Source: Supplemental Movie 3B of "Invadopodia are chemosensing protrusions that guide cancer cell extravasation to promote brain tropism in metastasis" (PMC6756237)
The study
The authors inject human breast cancer cells into a vein of the chick embryo chorioallantoic membrane (CAM), film them in the living capillary bed, and test what the kinase PAK1 does in invadopodia, the protrusions cells use to cross the vessel wall.

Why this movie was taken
It belongs to a comparison of protrusion dynamics in MDA-MB-231 control and PAK1 shRNA (knockdown) cells. The caption does not say which this file shows; as the second of the pair (3A, 3B) it is probably the knockdown, but this is unsure. The cells express fluorescent ZsGreen (green); injected fluorescent lectin labels the vasculature (red). By the methods, imaging began roughly 3 h after cell injection with a 60x lens; confocal z-stacks (0.5 µm steps) were taken every 30 s for 30 min and shown as maximum projections. The 61 frames fit this. Single panel; no printed clock or scale bar.

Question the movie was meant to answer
How do the outline and protrusions of the cells change over time, and how fast do protrusions extend or retract?

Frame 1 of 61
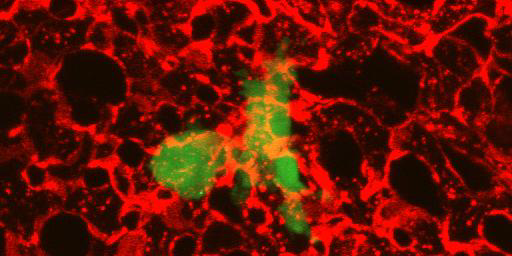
Human breast cancer cells have lodged in the capillary bed of a living chick CAM, a thin sheet of densely interconnected vessels where large tumour cells readily become trapped. Lectin binds sugars on the endothelial surface, so it outlines the vessel walls as a mesh. In other CAM work this mesh encloses unperfused tissue islands [PMC8669669], so the unlabelled rounded spaces may be islands rather than lumens. ZsGreen fills the tumour cells' cytoplasm and reports their shape, but not actin or protease activity.

In other work, arrested cells push actin-rich, matrix-degrading invadopodia through the vessel wall into the stroma. PAK1 promotes invadopodia disassembly, probably by phosphorylating cortactin, and silencing it lengthens their life [PMC5388532]. The movie asks how fast protrusions extend and retract, probably in PAK1-depleted cells.

About 3 h after injection, one cell body is rounded but tapers into a dimmer neck that already reaches its neighbour, a long, lobed body, one cell or several, moulded to the vessel network. That body has a short upper finger, a lower process ending in a fine knobbed thread, and a thin side spur with a swollen tip. Lectin strands cross both cell bodies, suggesting close contact with endothelium, but the projection collapses depth, so it cannot show whether either has crossed the wall. One frame cannot tell which protrusions are active.

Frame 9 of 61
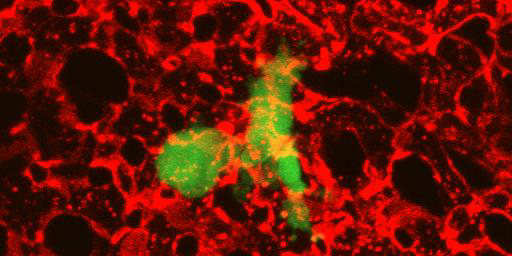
Over these four minutes the tumour cells hold their positions, and the elongated body changes mainly at its ends and edges. Its upper process is short until 2 min, then within one 30 s interval extends by about half the body's width to a swollen tip, and draws back over the next 1.5 min. The lower process already ended in a fine knobbed thread; this reaches farthest at the same 2.5 min frame and is slightly shorter, with its knob still present, at 4 min. Fast extension with slower withdrawal fits blebbing, which in other cells expands in 10–30 s and retracts over 1–2 min [PMC4632591], but actin-driven protrusion could also do this. Both ends peaking together could reflect a shared pressure change or a depth shift. A faint side lobe near the top has also drawn in, while the thin outer spur on the lower process persists.

The rounded cell stays compact, with no clear new protrusion. Neither cell shows visible progress across the vessel wall.

Lectin-positive patches come and go around the large unlabelled space while its interior stays dark and steady. This suggests blood still moves through the surrounding plexus, and favours the space being a tissue island rather than a lumen.

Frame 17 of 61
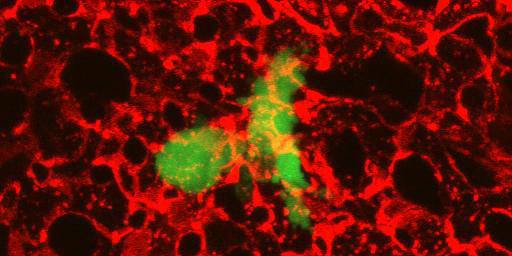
The elongated tumour body is remodelling at its edges without migrating. Its narrow upper process re-extends a little at 5 min, then shortens until the end is blunt by about 6.5 min, leaving only faint ZsGreen beyond it. Meanwhile a round-tipped knob emerges on the flank facing the rounded cell at 6 min and withdraws by about 7.5 min; a pointed spike then stands at the same site at 8 min. Loss at one site and repeated growth at another argue for local protrusion turnover, by actin or by blebbing, over a simple tissue shift, though the tissue also drifts slightly. ZsGreen alone cannot identify either projection as an invadopodium.

The lower process begins to draw in: its fine knobbed thread lingers, overlapping lectin, and fades by about 6 min. The outer spur beside it persists almost unchanged, so the protrusions differ in stability.

The rounded cell's lower bulge flattens slightly while its neck toward the elongated body becomes modestly brighter, probably as cytoplasm enters it. Faint ZsGreen patches above and below the cell persist, perhaps thin or deeper cell parts. Neither cell visibly advances out of the vessel.

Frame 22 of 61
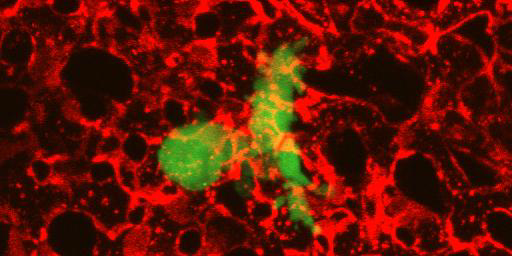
The elongated tumour body enters a more protrusive phase, with several sites extending while its main mass stays put. Its upper process, blunt with only faint ZsGreen beyond it at 9 min, reaches outward by 9.5 min, is a continuous slanted finger at 10 min and is slightly thinner by 10.5 min. Most of this gain fits within one or two 30 s intervals, so the site can be reused after withdrawal. Cytoplasm may be refilling a thin process that never fully retracted.

The outer spur on the lower process, present since the start, gives support for refilling: a bright knob swells at its base at 9 min, and by 10 min its far bulb is brighter, as though cytoplasm had moved outward along the tube. A side lobe emerges opposite by 10 min, and the lower tip narrows and lengthens slightly by 10.5 min. The earlier flank spike dwindles to a small bump, while a bulge on the opposite flank and knobs near the upper end appear by 10.5 min. This staggered gain and loss supports local turnover more than whole-tissue movement.

The rounded cell stays compact, and its brighter neck still reaches the elongated body. Neither cell visibly leaves the vessel.

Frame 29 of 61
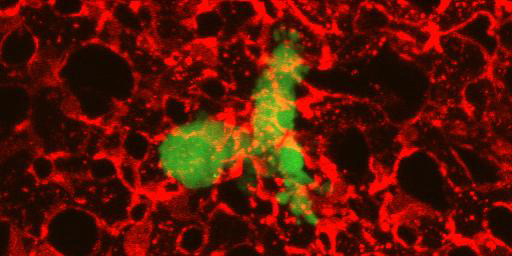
The elongated tumour body now redirects its upper process instead of simply withdrawing it. The slanted finger reaches farther, to a lectin-positive strand by 11 min, and shortens and thins by 12 min. At 12.5 min only a faint trace of it remains, and a new process with swollen segments points straight out along the body's axis. That one is longest at 13 min, thin and beaded at 13.5 min, and shortened to small rounded knobs by 14 min. The slanted finger lasts nearly three minutes and the straight one under two, more like exploratory probing than a stable invasive protrusion. Rounded, beaded form and rapid cycling keep pressure-driven blebbing or retraction of a thin tube as plausible as actin-driven extension.

The lower process is out of step: it loses its side lobe by about 12 min and its long tip by 11 min, stays blunt and knobbly, then gains a new inner lobe and a brighter, pointed tip at 14 min without regaining its earlier reach. That favours local control. The outer spur persists throughout.

The bright lower segment rounds up slightly, and the dark seam separating it from the upper mass, along a lectin-positive strand, becomes sharper. It may be a boundary between two cells or one cell pinched against the vessel. The rounded cell stays compact, and neither visibly exits.

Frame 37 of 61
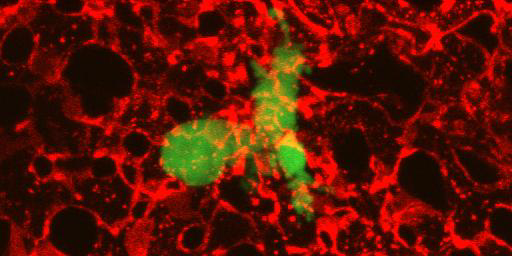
The elongated tumour body withdraws its upper probes, then extends a longer one from the same end. The knobs there at 14.5 min are gone by 15.5 min, leaving a blunt end. Faint, separate ZsGreen segments flank the tip at 16 min. A beaded finger is present by 17.5 min, and by 18 min it is a thin thread with a swollen tip, about as long as the body is wide. Repeated use suggests that this end stays primed for protrusion, perhaps by local actin regulation or because the vessel offers open space. The beads could be cytoplasm moving along a thin tube or blebbing.

On the flank facing the rounded cell, a small knob at 16 min is followed by a rod-like spike by 17.5 min. Meanwhile the lower process loses its inner lobe by 15.5 min, when a second bright knob swells at the base of its outer spur. The spur's far bulb then dims by 18 min, but the thin tube remains, so this protrusion has outlived every upper probe. Turnover remains local.

The rounded cell grows smoother, and the faint ZsGreen above it nearly disappears, perhaps through retraction or a depth shift. Neither cell visibly exits.

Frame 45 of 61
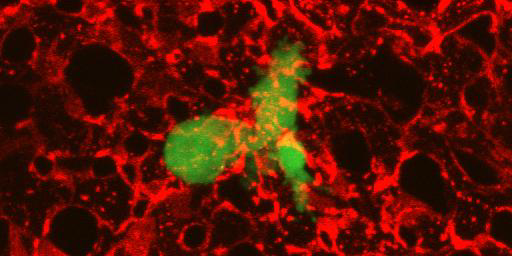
The elongated tumour body shifts toward withdrawal, losing its longest probe without moving its main mass. The upper process is still nearly fully extended and more thickly beaded at 18.5 min, thins to a faint thread at about two-thirds of its reach by 19.5 min, is a small stub by 20.5 min and is blunt by 22 min. This withdrawal is steady, taking minutes where extension took about one, and would fit cytoplasm being drawn back as cortex contracts, or lost actin support; a thin tube could also slip below detection. The flank spike shortens to a stub at 18.5 min, persists as a thinner thread until about 21.5 min, then fades.

The lower process narrows by 19.5 min and shortens toward 22 min, ending in a smooth taper. Rounded knobs beside it, one apparently separate at 20.5–21 min, come and go and could be blebs. The outer spur briefly refills at 19 min, then thins to a faint thread.

The rounded cell bears one tiny knob on its outer margin at about 19–20 min, its first distinct protrusion, which then vanishes; otherwise it stays compact. Neither cell visibly exits. Beside the large dark space, lectin-positive material appears at 21 min and largely clears within a minute, again consistent with flow around a tissue island.

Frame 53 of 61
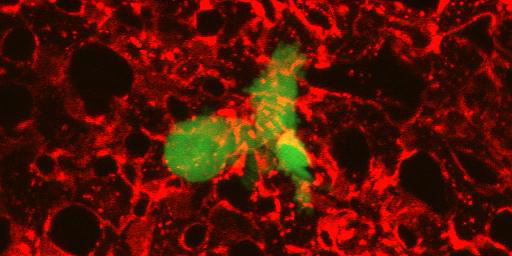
The elongated tumour body probes again from both ends, but none of the new extensions lasts. The bright lower segment first throws out a broad lobe on its inner side at 22.5–23 min, which shrinks within the next minute. The upper end, blunt at 22 min, bears a short, round-tipped finger by 23.5 min. This thins by 24.5 min and is gone by 25.5 min, so the site remains reusable, but this probe reaches only about half as far as the one at 18 min. The lower process lengthens over the same period, becoming knobbly with a swollen tip at 23.5 min and a split one at 24 min, then shortens and loses most of its side knobs by 26 min. The two ends now rise and fall roughly together, so a shared trigger such as a pressure change, or a depth shift, is possible alongside local actin turnover. The outer spur refills faintly at about 25 min, then dims again and is barely visible by 26 min.

The rounded cell stays compact, though faint ZsGreen reappears above it at about 26 min. Neither cell visibly exits.

At 23.5 min lectin-positive material briefly fills channels around a nearby dark space and clears within 30 s, probably labelled blood cells or plasma flowing around a tissue island.

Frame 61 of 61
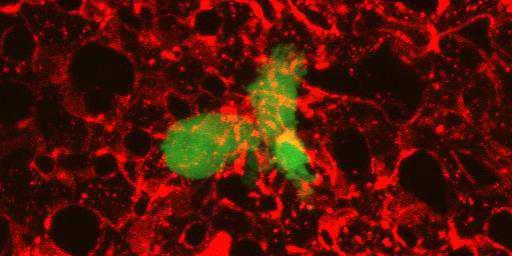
The elongated tumour body keeps probing to the end of the recording, but still converts no probe into a lasting advance. A thin, slanted finger stands at its upper end at 27–27.5 min, shortens at 28 min and is gone by 28.5 min. By then a rod-like spike stands out on the flank facing the rounded cell; it is a short stub by 29.5 min and merges into the margin at 30 min. The lower process has an inner lobe at 27.5 min and narrows to a fine tip at 28.5 min, while its bright segment bulges toward the rounded cell's neck at 29–29.5 min. These sites peak at different times, which weakens the shared trigger I suggested and favours local turnover.

The lower process ends clearly shorter: relative to the tissue its tip has drawn back by roughly two-thirds of the body's width since the start. The outer spur, thinning for several minutes, is lost by about 29 min.

The rounded cell shows only small bumps on its margin. Neither cell visibly exits.

Over 30 min, most probes form within a frame or two and last one to a few minutes, whereas the spur lasted more than 20. Without a known control or an actin marker, this turnover cannot be attributed to PAK1 loss or to invadopodia.

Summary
Human breast cancer cells lodged in the CAM capillary plexus sit against lectin-labelled endothelium, and ZsGreen reports their shape. In other work, such cells cross the wall using actin-rich invadopodia, whose disassembly PAK1 promotes [PMC5388532].

Here the elongated body (one cell or several) probed repeatedly from a few sites, mainly its two ends and one flank. Its upper end shot out a finger at 2.5 min, another on a slant at 9.5–12 min, redirected it along its axis at 12.5–13 min, broke it into knobs at 14 min, sent out its longest thread at 18 min, and was blunt by 22 min. Shorter probes followed at 23.5 and 27 min. Knobs and lobes cycled on the lower process, often out of step, which suggests local control by actin or blebbing.

Two slower changes ran beneath this. The lower process shortened by roughly two-thirds of a body width, and a thin, bulb-tipped spur beside it, present from the start, lasted more than 20 min before thinning away. The rounded cell stayed compact, with only tiny, brief knobs, while its neck toward the elongated body thickened slightly. Neither visibly exited.

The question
The movie answers this partly. Most probes appear within one or two 30 s intervals and last one to three minutes. Extension covers about a quarter to just over half a body width per 30 s; withdrawal is usually slower, about 0.05–0.3. The clearest cycles are frames 5–9 (fast extension, then withdrawal), 19–22 (extension), 25–29 (redirection and beading) and 35–45 (longest probe, then steady withdrawal). Frames 1, 17, 29, 45 and 61 show the lower process shortening overall.

Without a scale bar, speed is only relative; 30 s sampling may miss faster events, and depth shifts may mimic some changes. PAK1's effect cannot be judged. The file listed as Movie 3A has a different format (378 frames and an extra label), so it is not an evident match. The file listed as Movie 4 has this movie's frame count and size, and its lobed tumour cell is much quieter: about 2% of its area changes per 30 s, against 7% here. Its condition is unknown. If PAK1 loss stabilises protrusions, fast turnover here need not mean knockdown.

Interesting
1. One protrusion is far more stable than the rest. The outer spur stays in place for over 20 min, and its far bulb brightens after a knob swells at its base at 9 min. The brief probes resemble blebs, which in other cells expand in 10–30 s and retract over 1–2 min [PMC4632591]; the spur's life is closer to that of invadopodia in fibroblasts, about 17 min on average [PMC5388532]. Its persistence is clear, its identity a guess. Tks5 or cortactin imaging with a protease reporter would test it.

2. The rounded cell and elongated body are already bridged by ZsGreen at frame 1, through a neck that brightens over about 10 min and then levels off. A dark seam also divides the elongated body along a lectin-positive strand. These could be touching cells, or parts of one cell squeezed by the vessel. Two-colour tumour cells and full z-stacks would tell. Lectin over the rounded cell fades, but average signal fades similarly across the field, so this is not evidence of endothelium parting.

3. The upper end keeps reusing one site for thin, beaded probes. It may hold a persistent actin-regulatory patch, or simply face open space. Reuse is clear, but its mechanism is a guess. Lifeact imaging with Arp2/3 or myosin inhibition would separate actin-driven probing from blebbing.

